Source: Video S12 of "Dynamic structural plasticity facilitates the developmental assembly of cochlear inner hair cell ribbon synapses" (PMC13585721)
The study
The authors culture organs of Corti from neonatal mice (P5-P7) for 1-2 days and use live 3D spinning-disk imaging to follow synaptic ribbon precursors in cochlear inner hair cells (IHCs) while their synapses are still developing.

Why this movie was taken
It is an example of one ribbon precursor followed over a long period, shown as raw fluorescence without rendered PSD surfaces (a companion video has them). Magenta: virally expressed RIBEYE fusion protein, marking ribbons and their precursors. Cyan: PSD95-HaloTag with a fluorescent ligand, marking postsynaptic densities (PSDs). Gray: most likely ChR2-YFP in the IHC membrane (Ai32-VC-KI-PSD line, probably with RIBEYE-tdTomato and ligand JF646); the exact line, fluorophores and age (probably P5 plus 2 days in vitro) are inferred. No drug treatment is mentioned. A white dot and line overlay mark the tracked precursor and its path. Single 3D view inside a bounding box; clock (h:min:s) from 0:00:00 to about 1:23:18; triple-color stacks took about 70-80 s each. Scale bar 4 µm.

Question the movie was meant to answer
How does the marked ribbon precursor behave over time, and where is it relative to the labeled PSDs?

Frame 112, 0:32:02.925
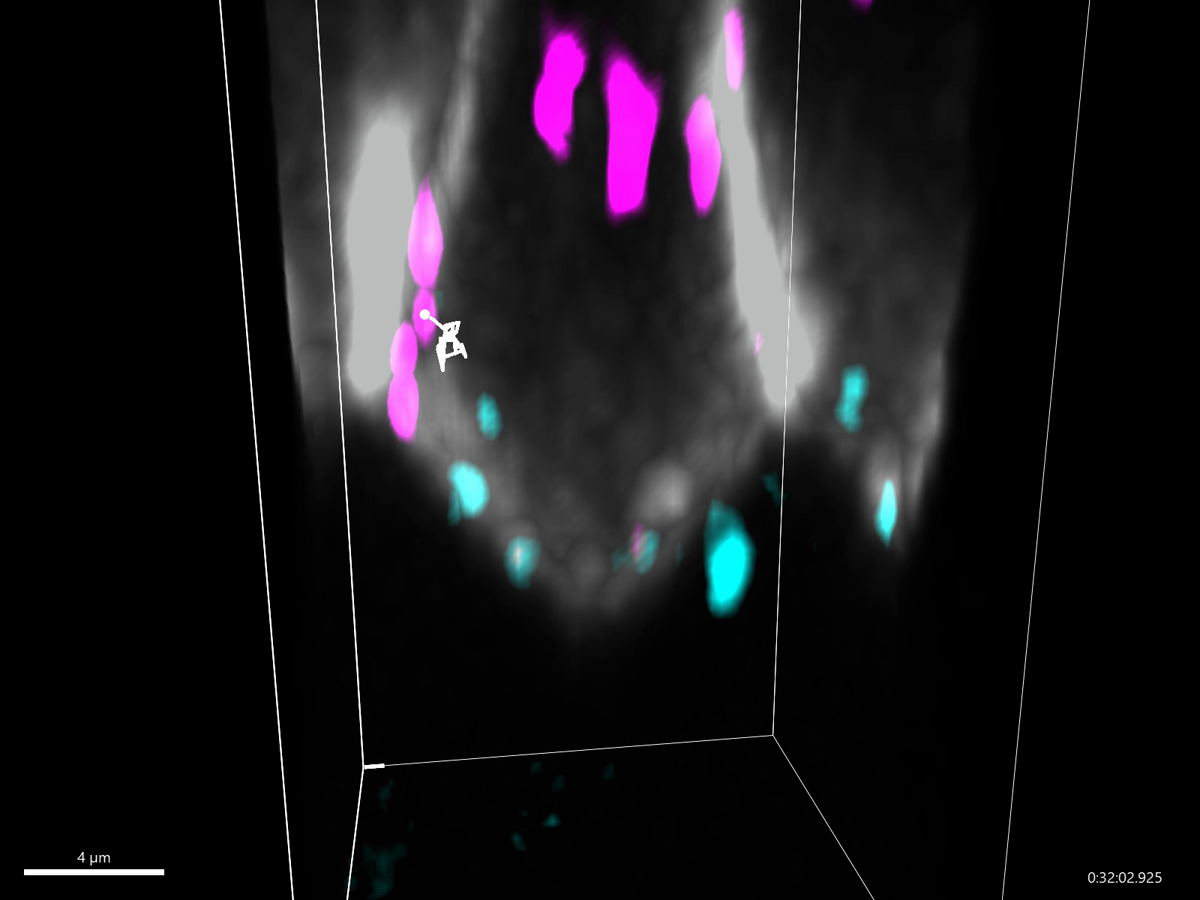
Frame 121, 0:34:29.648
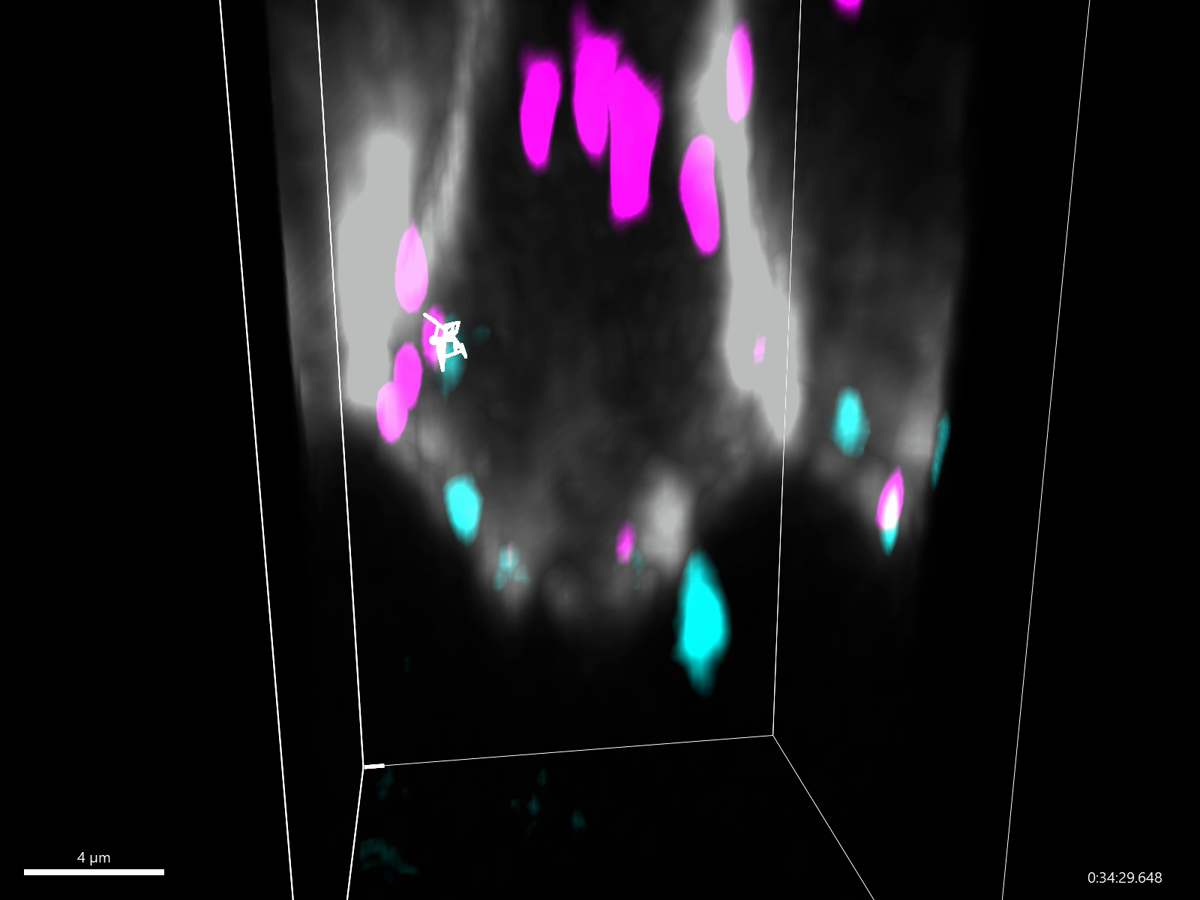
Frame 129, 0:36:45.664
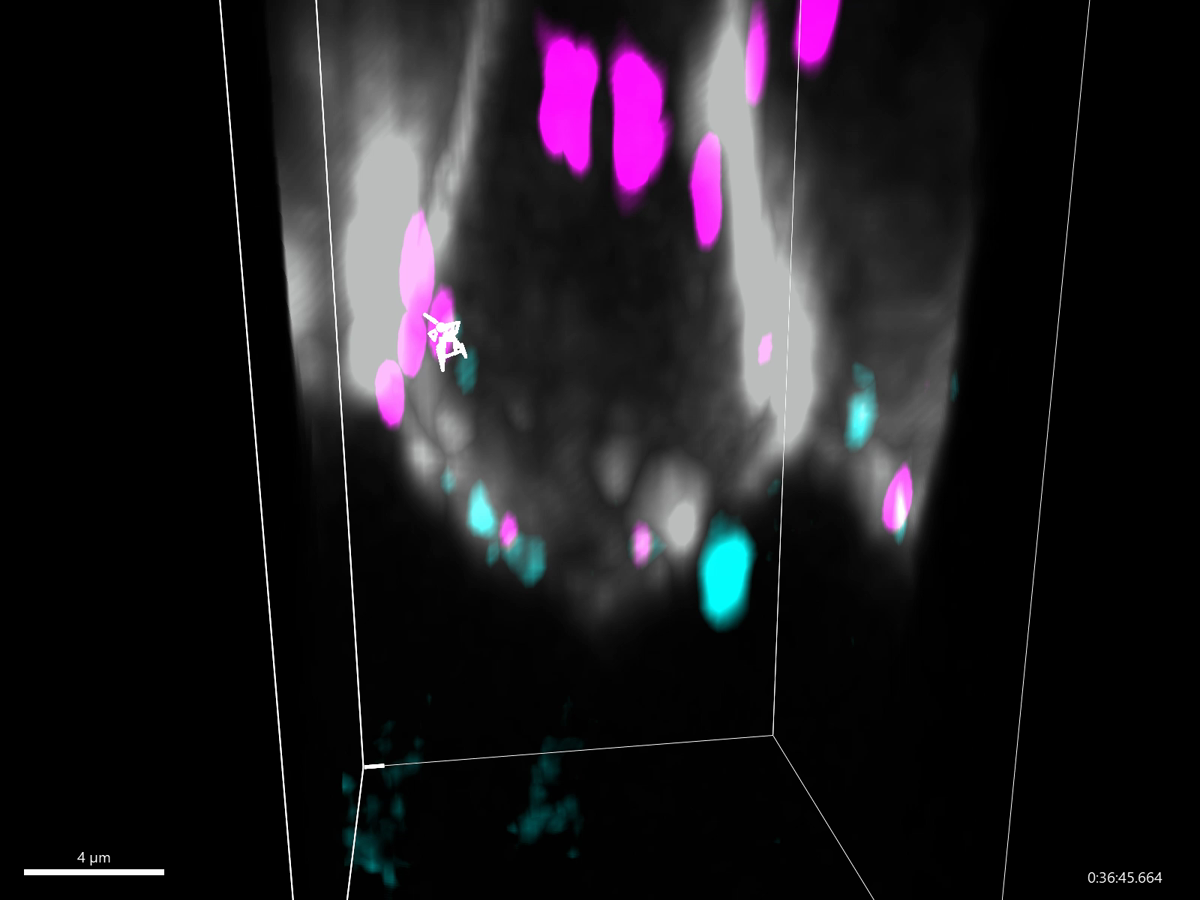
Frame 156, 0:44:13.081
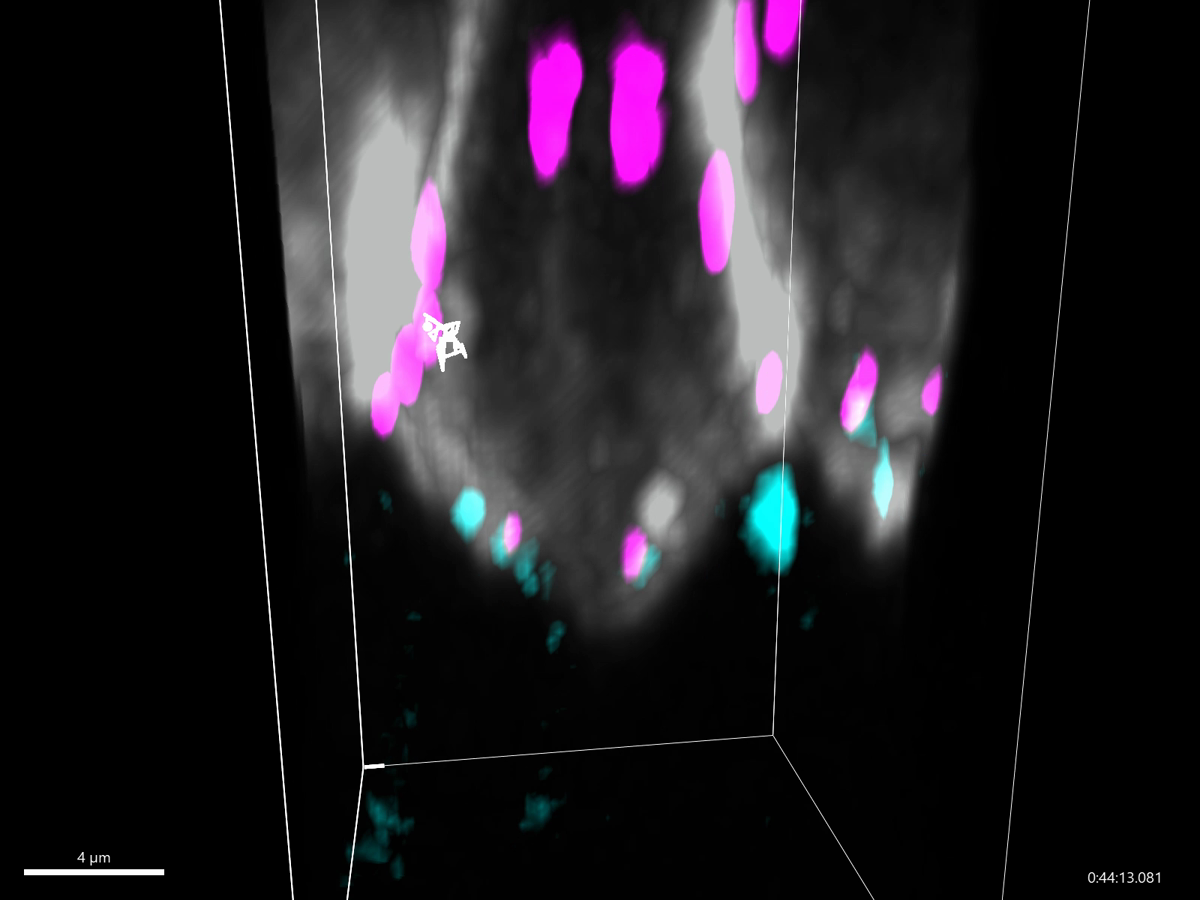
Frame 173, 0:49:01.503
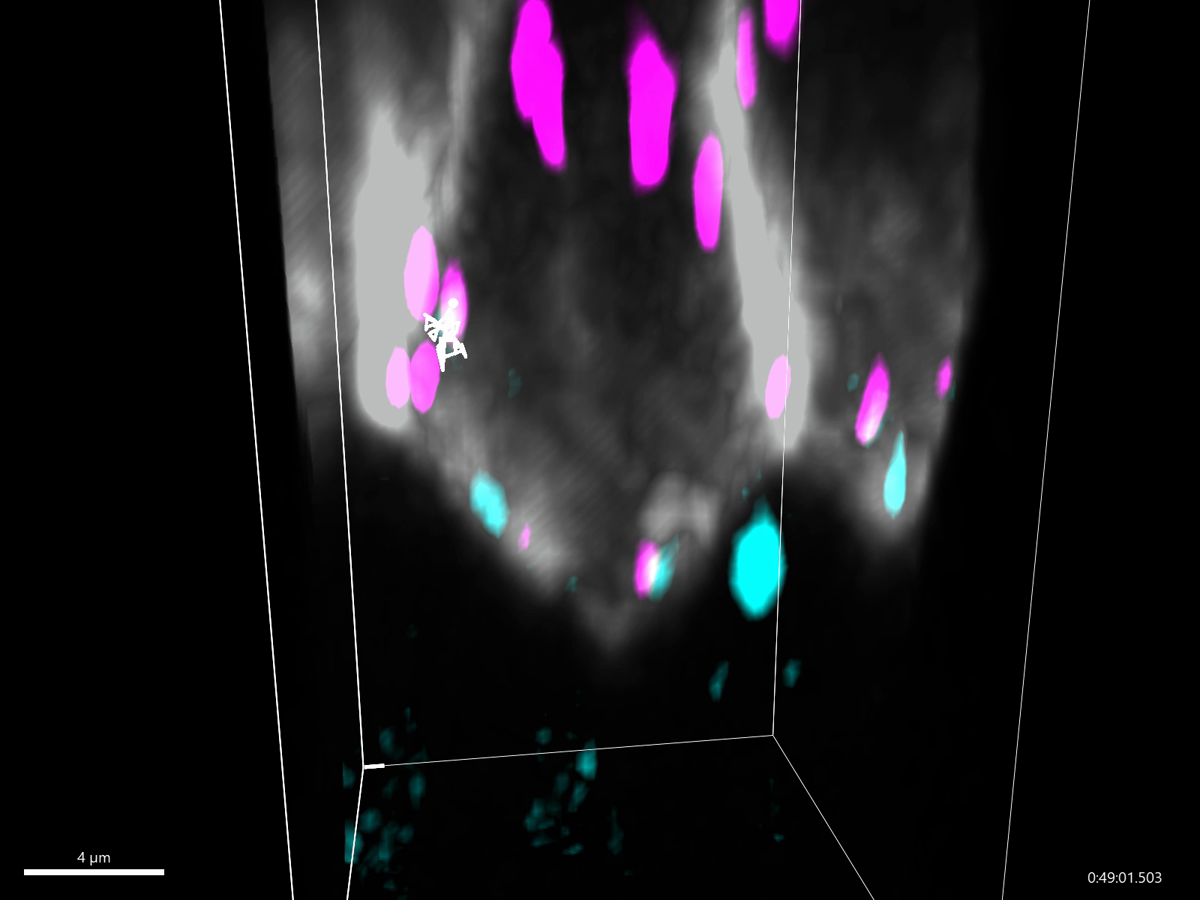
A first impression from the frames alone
The precursor pauses mid-route where PSD95 signal recurs before and after its passage. A faint PSD95 speck or strand appears repeatedly about 1-2 µm basal and inward of the cage (frames 112, 163-196, 231). It becomes a patch bordering the precursor during its slow phase (frame 255), and is seen near or on the drawn path again after the precursor has gone (frames 274-300). The slow phase of the run (about frames 240-255) falls beside this zone. A PSD is postsynaptic and must lie outside the hair cell, so the path may follow the front or back basolateral membrane beneath an afferent branch and not cross the cytoplasm. Inference: this could be an intermediate postsynaptic site that briefly captures the precursor, or an afferent neurite that parallels its route.

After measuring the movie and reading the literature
Ribbon slowdown en route not tied to PSD95
In one mouse hair cell, one synapse-building particle jumped once and then moved more slowly, and although postsynaptic label showed up beside its path, the slowest step came when that label was 0.8-1.3 µm away, so a stopover synapse is not demonstrated.

The decisive test, 3D distance from precursor to PSD95 and membrane, cannot be run on this rendered movie. What follows is one run, in one cell, in projection.

In the first postnatal week, ribbon precursors in inner hair cells can leave one synapse and join another. The first reader saw this one slow midway, where PSD95 label came and went, and proposed a stopover synapse or a neurite beside the route.

The movie holds 69 real time points, about 73 s apart, so the slow phase, frames 240-255, is four images. Positions read from the companion rendering give one jump of 2.09 µm, then steps of 0.27, 0.63, 0.42, 0.73 and 1.25 µm. The slowing is real, but only one of four mid-route steps is near the scene's typical jitter of 0.1-0.3 µm.

The PSD95 patches are real, and the authors rendered them as surfaces. During the slowest step the nearest label was 1.29 then 0.83 µm from the precursor's edge. The mid-route patch touched it at one time point, frame 255, and the next step was 0.73 µm. Across the four mid-route steps there was no slowing as label came nearer, at any of five thresholds. Over 11 steps, speed and distance were uncorrelated (rho -0.30, p=0.37), but only a correlation above 0.62 would have been detected. Against my reading, small steps do occur beside label at both ends of the journey, as the paper reports for engaged ribbons, and the sideways step before contact could be an attraction.

There is no fixed recurring site. Before the run, label came within 0.8 µm of the route points in 2-9% of time points; afterwards in 11-56%. Patches ranged over 2 µm, and the early ones lay left of the path. Several look like extensions of the patch at the vacated synapse, by eye only.

Objects are stretched vertically about twofold, and the track's shading under surfaces does not settle depth. PSD surfaces were filtered for nearness to the hair-cell membrane, and the caption of Fig. 6E, probably this cell, says exchange runs along it. The reader's membrane route is thus plausible but inferred. That figure could not be opened.

The paper already reports mixed speeds and slow 'walking', and co-moving ribbon and PSD; stop-and-go motion and stalling are known. S10, the only independent transfer, lingers near both a small patch and its destination.

I favour ordinary intermittent transport near mobile PSD95 patches, at about 0.6. What is left as new is one projected contact; raw 3D data, many tracks and labelled afferents would decide.

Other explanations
1. Brief capture at an intermediate synapse (0.15). For: contact at t59, sideways-back step t58-59, S10 lingering. Against: the slowest step precedes contact and the step after contact is larger (0.73 µm); contact at 1 time point, whereas the paper asks three frames within 500 nm for engagement; no slowing with nearness in the four mid-route steps.
2. Vacated PSD or its neurite follows or parallels the ribbon (0.2). For: cyan extends basally from the cage, reaching y=443 px at t59-60, and late patches (t66-69) lie on the path; membrane route suggested by the Fig. 6E caption. Against: its tip was already at 437 px at t52-54, before the jump, and 382 at t56; no afferent label.
3. Projection or blur alone (0.05). Objects are elongated vertically (median height/width 1.9 cyan, 2.4 magenta), suggesting the optical axis is near vertical, so strand shape and vertical distances may be inflated. Surfaces tint the track but depth order stays ambiguous.

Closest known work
Nearest: PMC13585721 (source, opened): same event, mixed exchange speeds, confinement on PSD engagement, co-mobile ribbon/PSD; differs in claiming no mid-route PSD contact. PMC11042220 (opened by keyword): IHC precursors with jumps and near-static periods on microtubules; no PSD label in passages read. PMC12286606 (opened by keyword): zebrafish precursors confine, stall, switch filament and reverse; no postsynaptic stop in passages read. PMC13664569 (opened by keyword, review by the same group): transsynaptic and retrograde signalling at these synapses; no ribbon pausing at an intermediate PSD in passages read. Other hits were seen only as abstracts. Left as new: only a single projected contact (t59) between a travelling precursor and a PSD95 patch.

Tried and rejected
Automatic white-dot tracking failed; its first speed-distance numbers are discarded. Whole-field registration returned zeros, probably locked on static features; wall matching was coarse and the base match hit its search limit. Track occlusion gave no depth order. S10 automatic distance was contaminated by the cyan track line. PSD95 near the route is commoner late, so a time-shuffled null is not clean; a shuffled-path test across many tracks was not possible with one overlay track.

